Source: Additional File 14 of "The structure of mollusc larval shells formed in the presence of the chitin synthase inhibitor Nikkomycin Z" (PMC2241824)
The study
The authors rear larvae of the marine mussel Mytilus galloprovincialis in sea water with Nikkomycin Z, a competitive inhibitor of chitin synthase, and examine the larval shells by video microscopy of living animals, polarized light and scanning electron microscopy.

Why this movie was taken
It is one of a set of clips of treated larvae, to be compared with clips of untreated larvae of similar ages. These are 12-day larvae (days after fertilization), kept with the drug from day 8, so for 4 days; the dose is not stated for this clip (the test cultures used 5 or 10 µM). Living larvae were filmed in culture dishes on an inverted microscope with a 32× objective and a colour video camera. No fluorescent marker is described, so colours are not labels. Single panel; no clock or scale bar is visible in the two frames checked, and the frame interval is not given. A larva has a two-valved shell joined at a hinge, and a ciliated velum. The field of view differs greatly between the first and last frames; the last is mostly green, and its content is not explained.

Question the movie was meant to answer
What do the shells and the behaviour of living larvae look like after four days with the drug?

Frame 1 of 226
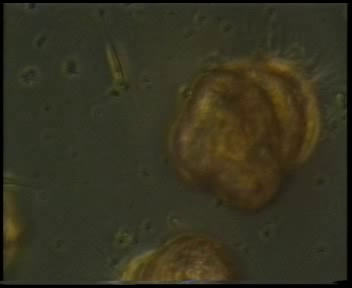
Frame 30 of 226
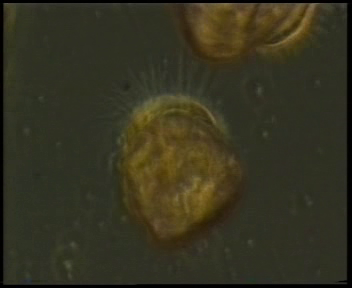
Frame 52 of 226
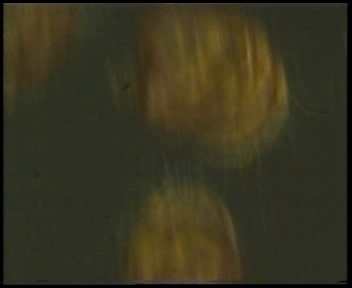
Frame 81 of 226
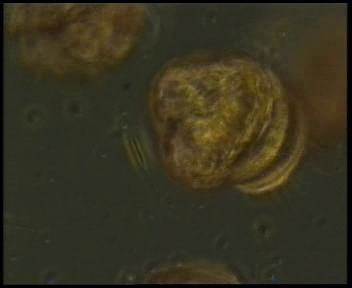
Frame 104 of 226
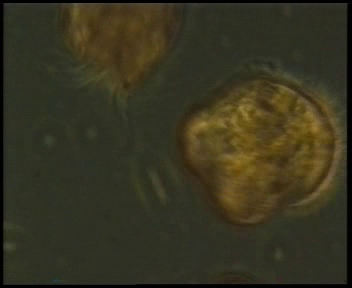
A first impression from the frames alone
A two-lobed notch stays opposite the velum through large turns and becomes heart-shaped. Seen: the same larva shows an indentation between two rear lobes in frames 13, 65, 97, 142, 168 and 192. It keeps its place relative to the ciliated front, though its depth varies and it is shallow near frames 58 and 91. Known: an untreated 12-day larva should have a convex umbo over the hinge. Inference: the hinge side may be truly indented, as expected if hinge or shell-field matrix failed. A strong alternative is that the lobes are two ordinary umbones seen obliquely, with the hinge line as the groove between them. The varying depth fits that alternative as well as it fits a deformity.

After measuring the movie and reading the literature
Notched mussel larva is already in paper's figure
A drug-treated mussel larva has a real notch in its hinge side that shows at many angles, but the authors already printed this same animal as their example of a bent hinge, and a shallower dent also occurs in an untreated larva.

Mussel larvae of this age should have a straight hinge with an umbo bulging over it. One larva in this clip instead has a bite out of the side away from its cilia, between two lobes. What cannot be tested comes first: there is no strictly side-on view or 3D data, no picture of this hinge before the drug, and no control at matched tilt.

The notch itself is real. It is 9-16% of body diameter deep in 11 of 15 measured frames while its direction turns by about 148 degrees, and it lies 135-165 degrees from the cilia in 7 of 7 frames checked. In the other 4 frames it is only 2-3%, and in frame 91 almost gone. Depth therefore depends strongly on tilt, and the final heart shape is a change of view, not of shell.

Two normal umbones with the hinge groove between them could look somewhat alike. In the one untreated 12-day larva seen end-on, the groove is a dark lengthwise slit with little notch in the outline. Here the shell rims run across the body, from which I infer that both lobes belong to the nearer valve. A treated larva lying on its side in the 15-day movie is dented 23%, where overlap cannot be the reason. I favour a truly concave hinge at about 82%.

The paper already says so, with this very animal: the inset of Figure 5c matches frames 157-167, arrowhead on the notch, 'curved along the hinge line'. Text and movie legends repeat it, and Figure 11e shows a curved hinge in a younger treated larva.

The cause is open. One larva in the untreated 8-day movie has a dented hinge and protruding tissue, shallower at 3.5-4.3%. A second untreated larva measured 8-10%, mostly because the outline was cut at its dark margin; so treated and control ranges overlap and I claim no difference. With drug from day 8, malformation at day 12 averages 41-43% against 33% in controls, with deviations above 30 points, and the authors call this no obvious increase at that magnification. Later work in this species traced concave hinges at low pH to a dented chitinous matrix formed in the first days (PMC6304040). This dent may thus predate the drug. Against that, the authors saw none of the Figure 5 features in control shells.

What remains new is two cautions: tilt changes the notch several-fold, and a shallower dent appears in a control clip.

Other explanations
1. Two ordinary umbones seen obliquely with the hinge groove between them: about 13%. For: depth depends on view; an untreated 12-day larva seen end-on shows two rounded halves with a dark slit (File 8, frames 238-246). Against: in that 1 larva the slit runs lengthwise with little bite in the outline, while here the rims run across the body; the treated side-on larva in File 15 is dented without overlap. Not excluded, as tilt is unmatched.
2. Dent fixed before the drug: about 45% as a cause; compatible with the best explanation. For: 1 untreated 8-day larva has a dented hinge with protruding tissue (File 7, 3.5-4.3%); malformation at day 12 averages 33% in controls against 43% and 41% at 5 and 10 uM from day 8 with deviations of 33-36 points, described as no obvious increase; in this species hinge dents can arise at the shell-field stage (PMC6304040). Against: the dent in the untreated larva is shallower; authors report none of the Fig. 5 features in shells extracted from controls.
3. Focus, shadow or compression artefact: under 3%; sharp frames agree.
4. Soft tissue folding over time: under 3%; depth rises and falls rather than changing one way.

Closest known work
PMC2241824 (source, opened): same animal, same reading; nothing new is left about the notch itself.
PMC6304040 (opened, hinge passages) is the nearest other paper: M. galloprovincialis at low or fluctuating pH; scores 'abnormal hinge (concave D-shaped shell)', also with protruding mantle, linked to an indented chitinous matrix at 35 hours, in the presence or absence of calcification. Same: dented hinge, same species, organic matrix. Differs: pH stress in the first days, larvae about 3 days old, no chitin inhibitor.
PMC10579167 (opened, shape passages): triclosan on 48-hour Mytilus; concave, malformed or damaged shells and protruding mantle scored as defects.
PMC5396886 (abstract only): Laternula elliptica at low pH, irregular hinges.
Left as new: only the several-fold change of depth with view and a dented larva in a control clip.

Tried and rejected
Treated-versus-control depth comparison, tried twice: largest defects were set by umbo step, algae and touching larvae; after splitting outlines, several largest defects still came from box edges or neighbours and dark hinge margins were cut, so only the hinge-side defects are quoted, with overlap between groups. Ranking in frames 58-78 picked the shell-velum junction, so the rear notch came from lower-ranked defects. Real deepening with time: rejected, depth follows view. Absence in controls: rejected. Two umbones: judged unlikely, not excluded.

